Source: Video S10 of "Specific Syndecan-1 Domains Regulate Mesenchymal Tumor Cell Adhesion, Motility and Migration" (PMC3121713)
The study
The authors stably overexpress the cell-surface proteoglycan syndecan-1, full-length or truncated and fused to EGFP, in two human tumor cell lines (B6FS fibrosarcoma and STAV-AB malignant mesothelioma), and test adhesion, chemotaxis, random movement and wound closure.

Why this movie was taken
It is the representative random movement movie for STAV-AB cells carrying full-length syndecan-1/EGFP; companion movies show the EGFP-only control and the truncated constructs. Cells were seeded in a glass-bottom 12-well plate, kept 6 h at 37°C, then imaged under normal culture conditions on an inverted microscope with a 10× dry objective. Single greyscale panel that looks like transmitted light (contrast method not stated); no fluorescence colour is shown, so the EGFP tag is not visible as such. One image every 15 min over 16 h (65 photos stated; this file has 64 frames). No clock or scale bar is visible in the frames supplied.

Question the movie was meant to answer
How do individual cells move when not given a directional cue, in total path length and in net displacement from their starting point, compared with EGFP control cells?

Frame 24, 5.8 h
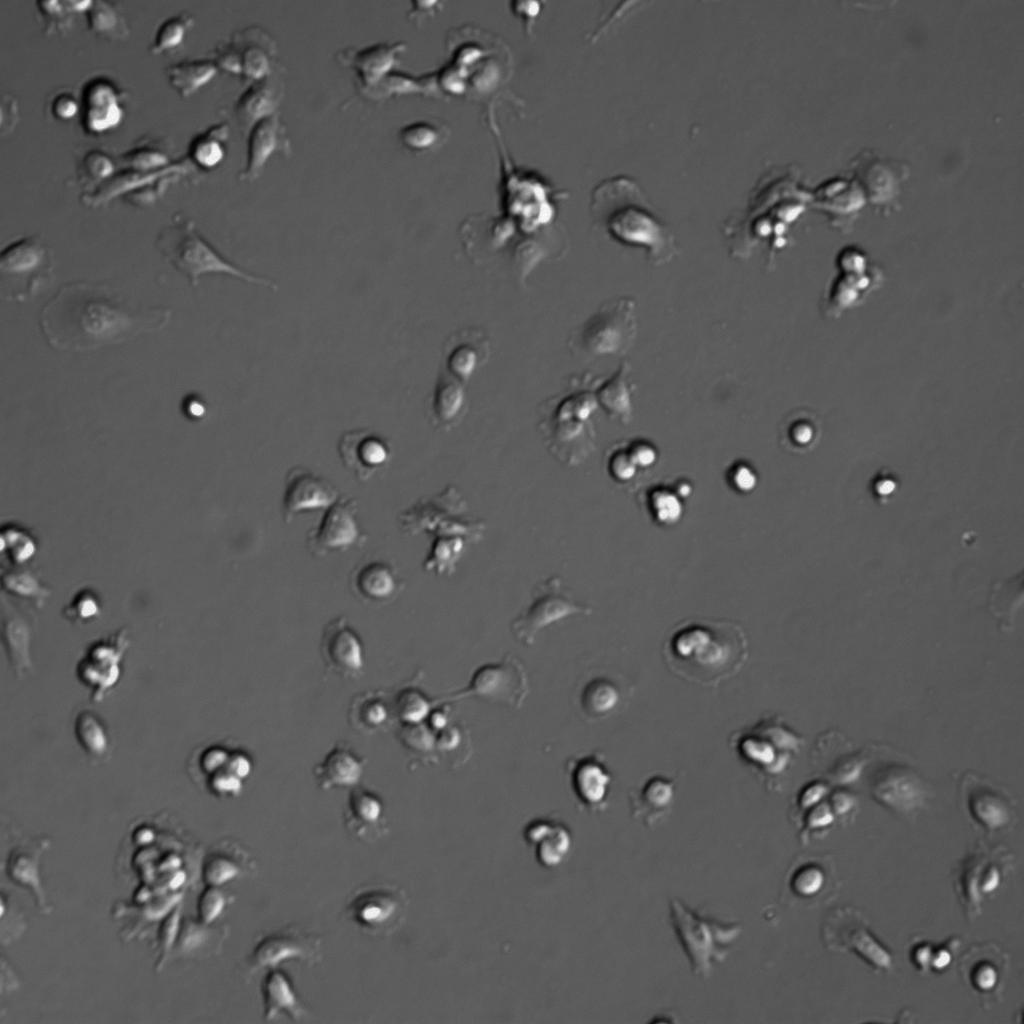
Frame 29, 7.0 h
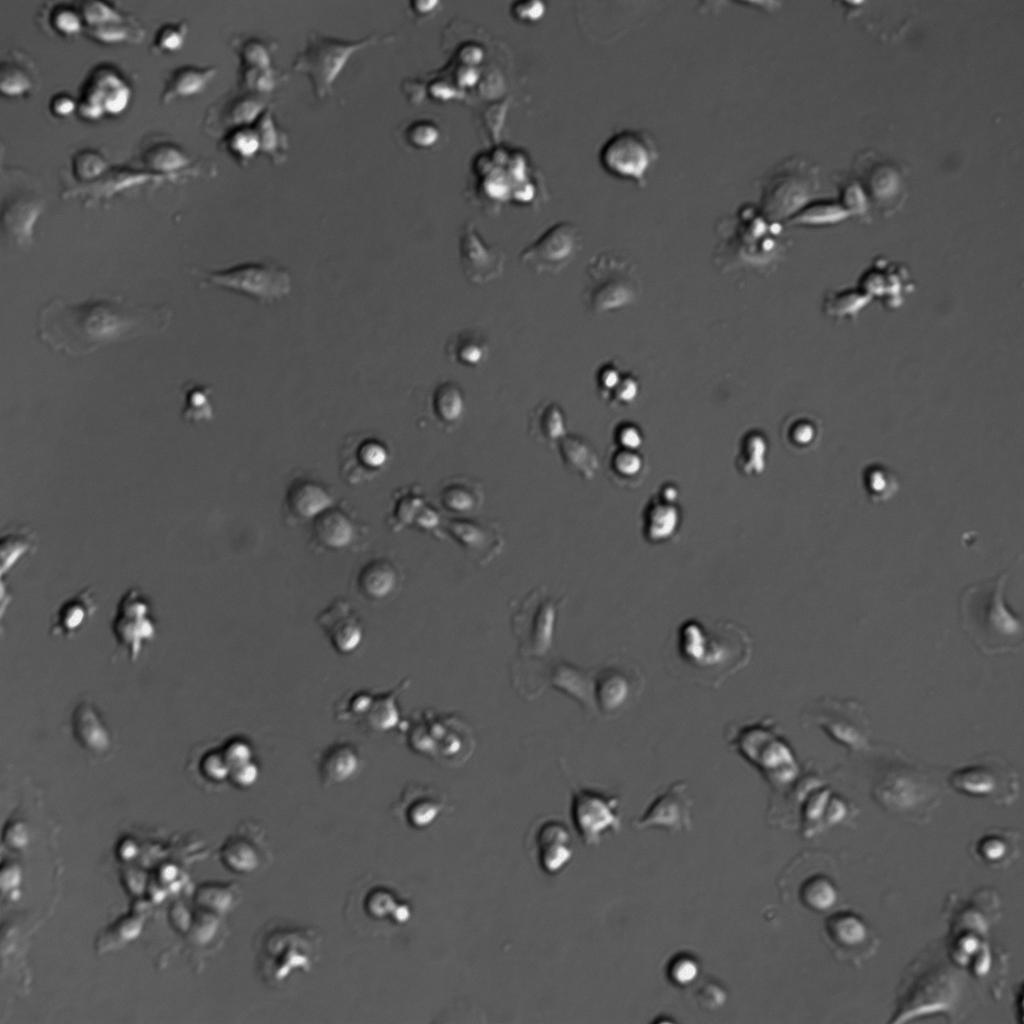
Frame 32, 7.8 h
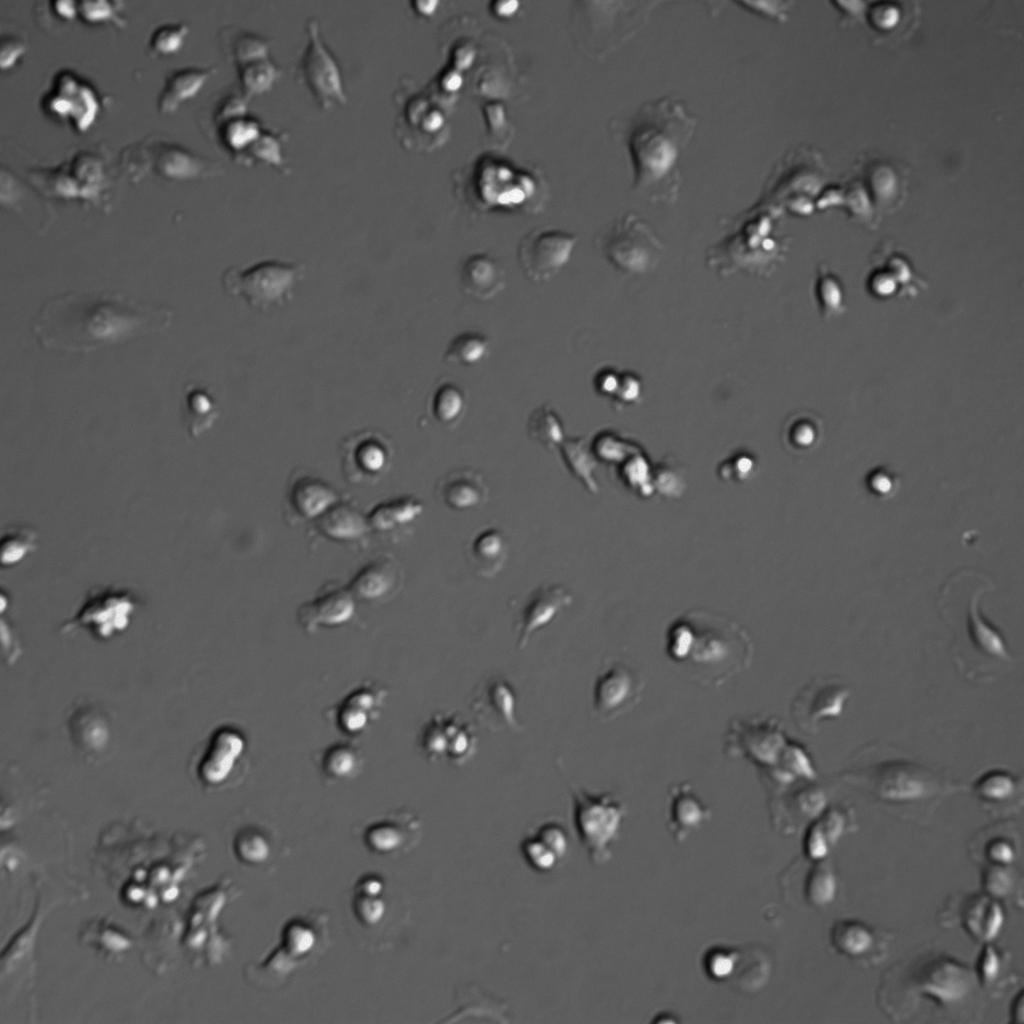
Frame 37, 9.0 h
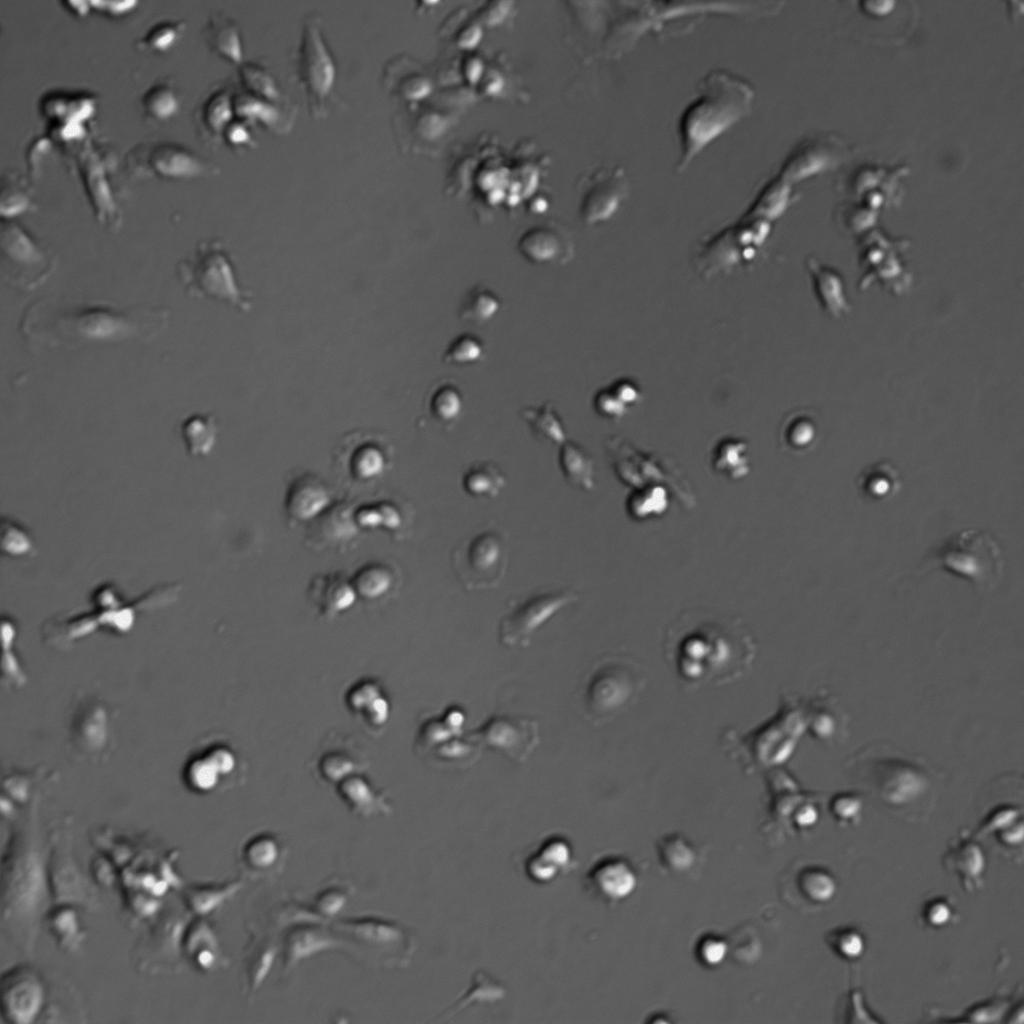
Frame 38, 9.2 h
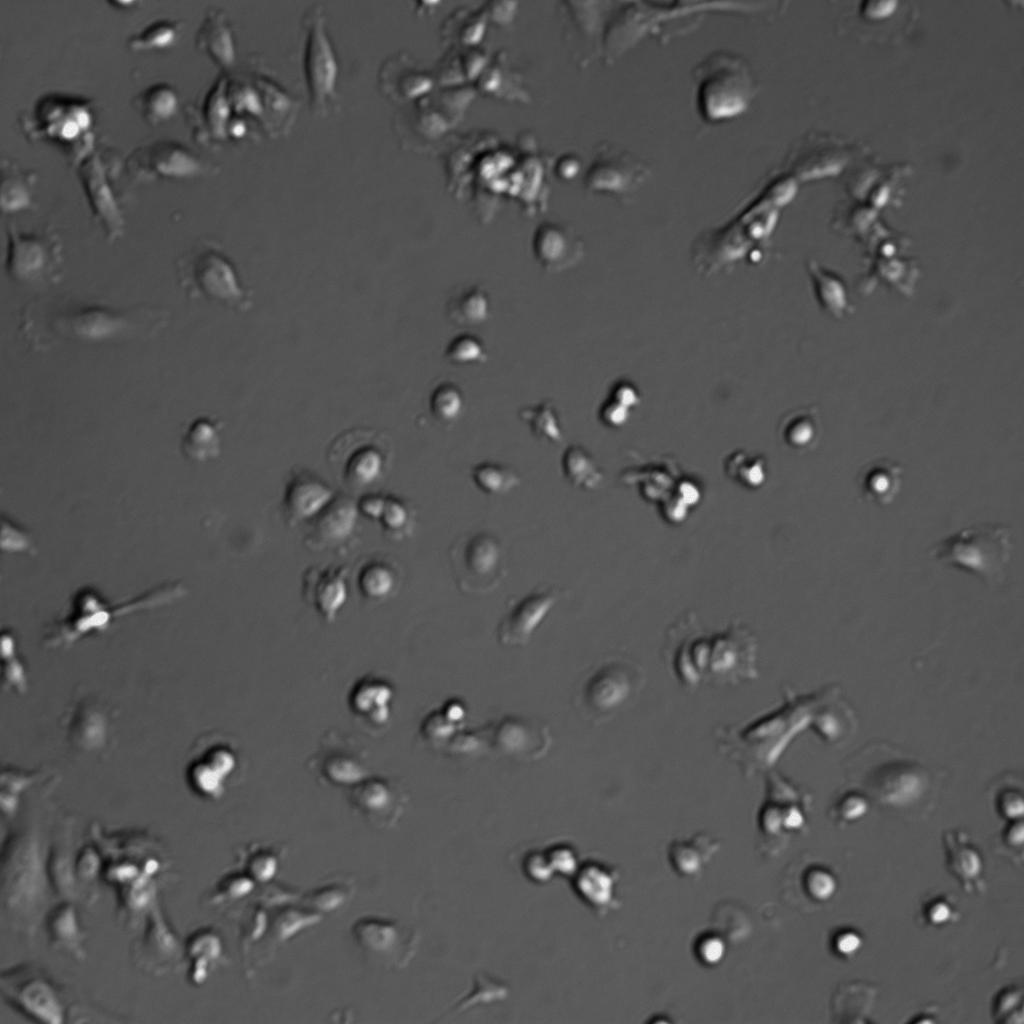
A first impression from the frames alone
One large cell goes through two rounding and re-spreading cycles without dividing. Seen: by position across the sampled frames, the two-fronted spindle cell of 4.5 h appears to be the same cell as the later large flat cell here. It becomes a large refractile ball at 6.8-7.0 h and re-spreads as one body by 7.5-7.8 h. It crawls about a body length or more to 9.2 h, becomes refractile again at 11.2-11.5 h, then flattens by 13.5-13.8 h into a disc larger than most neighbours. The notes treat these episodes separately. Inference: repeated contractile de-adhesion is simplest. An aborted mitosis or failed cytokinesis (a binucleate or polyploid cell) would also give a large cell that rounds without splitting. The first cycle led into travel, the second into a stationary disc, so rounding may reset polarity without fixing what follows.

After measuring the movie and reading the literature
Large tumor cell contracts and respreads without dividing
One large mesothelioma cell, followed through all 64 frames, pulls itself into a compact body and flattens again without splitting, most likely ordinary contraction during crawling, since smaller cells in the control movie do similar things; a failed division cannot be excluded without a DNA marker.

What cannot be tested comes first: the movie has no DNA, cell-cycle or myosin marker, so neither interphase nor a contractile mechanism is shown, and a failed division is not excluded.

What is seen, in one cell of one, is as the first reader said. A large STAV-AB cell beside the upper-central clump stays identifiable and twice rounds up and flattens without dividing. Its outlined area falls from 5758 to 3119 px and recovers to 5245 px over frames 26-31, and from 4712 to 3379 to 6003 px over frames 43-50, while its internal brightness variation about doubles. Focus worsens over the movie but hardly within an episode, and nearby solitary round cells do not change in step.

Three parts of the story need correcting. The cell is a large disc from frame 1, so neither rounding made it large. There are weaker contractions at frames 22-23, 35 and 38-39, so these are not two discrete cycles. It travelled at about 51 px/h before the first rounding and 49 px/h after it, slowed before the second, and elongated and moved again from frame 58. That removes the support for rounding as a polarity reset.

The best reading is a motile cell that repeatedly lets go, contracts and puts out a new lamella. A lamella and tail persist in the first rounding. The EGFP movie gave a useful comparison: a spread cell becomes a smooth ball for two frames and then two bodies, apparently a true division. The target's first rounding is unlike this. The second is closer: compact, with a notch at frame 46 and a similar duration. Afterwards one nucleus-like oval is seen, never clearly two, but at 10x in poor focus this is weak, and the two bodies of the EGFP division also overlap for a time. I give failed division about 12%.

In the EGFP control, 6 of 14 flagged events are single cells that compact and respread, one of them twice; in S7, 3 of 3 cells viewed do so, and in S9 one of two, ambiguous. The EGFP and S7 cells are smaller than the target, and another large disc in the main movie did not visibly round. So the behaviour does not need full-length syndecan-1, but no second cell of this size was found doing it, and no rates were established.

The paper reports only path length and displacement. Actomyosin-driven rounding of non-mitotic cells after partial de-adhesion is published, as are contraction cycles in migration. The observation is real but ordinary.

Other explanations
1. Failed cytokinesis or aborted mitosis at frames 45-47. For: compact, bright, notch at frame 46, duration compatible with the apparent EGFP division. Against: one nucleus-like oval afterwards (weak), no two bodies at any frame, cell already large at frame 1 (so the size is not a product of this episode). About 12%.
2. Pre-existing polyploidy: compatible with the best explanation, not testable; size does not show ploidy.
3. Contact-triggered retraction. A neighbour's process meets the disc at frames 12-15, its near edge retracts and it polarises; it bridges to the right clump at 18-19 and then detaches. One event, no statistics. It may have started the motility; roundings 1 and 2 occur when the cell is solitary. About 5% as cause of these.
4. Focus or display artefact: rejected.
5. Two different cells: rejected.
6. Rounding resets polarity: not supported in this one cell; speed does not change at either rounding.
7. Syndecan-1 effect: not supported, since EGFP cells also do it; rates between constructs were not compared validly.

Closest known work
Nearest: PMC10165398 (opened by passages), Dynamics of cell rounding during detachment. Same: cells round outside mitosis through actomyosin after partial de-adhesion and can respread. Differs: Accutase-treated HeLa; here spontaneous and repeated in one cell, with no markers. What is left as new is only this single example.
PMC9395190 (opened by passages): contraction and protrusion-retraction cycles in migrating mesenchymal cells, about 8 min in 3D matrix. Differs: faster, 3D, no full rounding.
PMC2705188 (opened by passages): contraction of round cells after microtubule loss; drug-induced.
PMC3483307 (opened by passages): STAV-AB cells; cites prolonged S phase with syndecan-1 overexpression; no failed division in the passages read.
Abstract openings only: PMC7380942, PMC6863396 (Rho-ROCK rear retraction), PMC4552721 (contact inhibition of locomotion).

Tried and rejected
(a) Automatic low-high-low count: 7 cycles in 29 tracks (S10), 14 in 65 (S6 EGFP), 8 in 42 (S7), 2 in 24 (S9). It missed the target. Viewing all 14 EGFP events gave 6 single-cell compactions with respreading, 1 apparent division and 7 others (two cells together, contact with a neighbour, blebbing, more than one body, slow or no respreading). So its counts are not rates and constructs cannot be compared.
(b) The division detector gave 8 candidates, none real on viewing, and missed the apparent EGFP division later found by eye. Its empty result means nothing.
(c) My earlier argument that a 0.75 h rounding is too short for mitosis is withdrawn: the apparent EGFP division has a 2-frame ball.
(d) A bilobed pair beside the target at frames 54-59 is already two bodies at frame 54.
(e) First segmentation merged the target with neighbours in frames 6-21; replaced by a check.
(f) Searches for spontaneous cyclic rounding found no exact match.

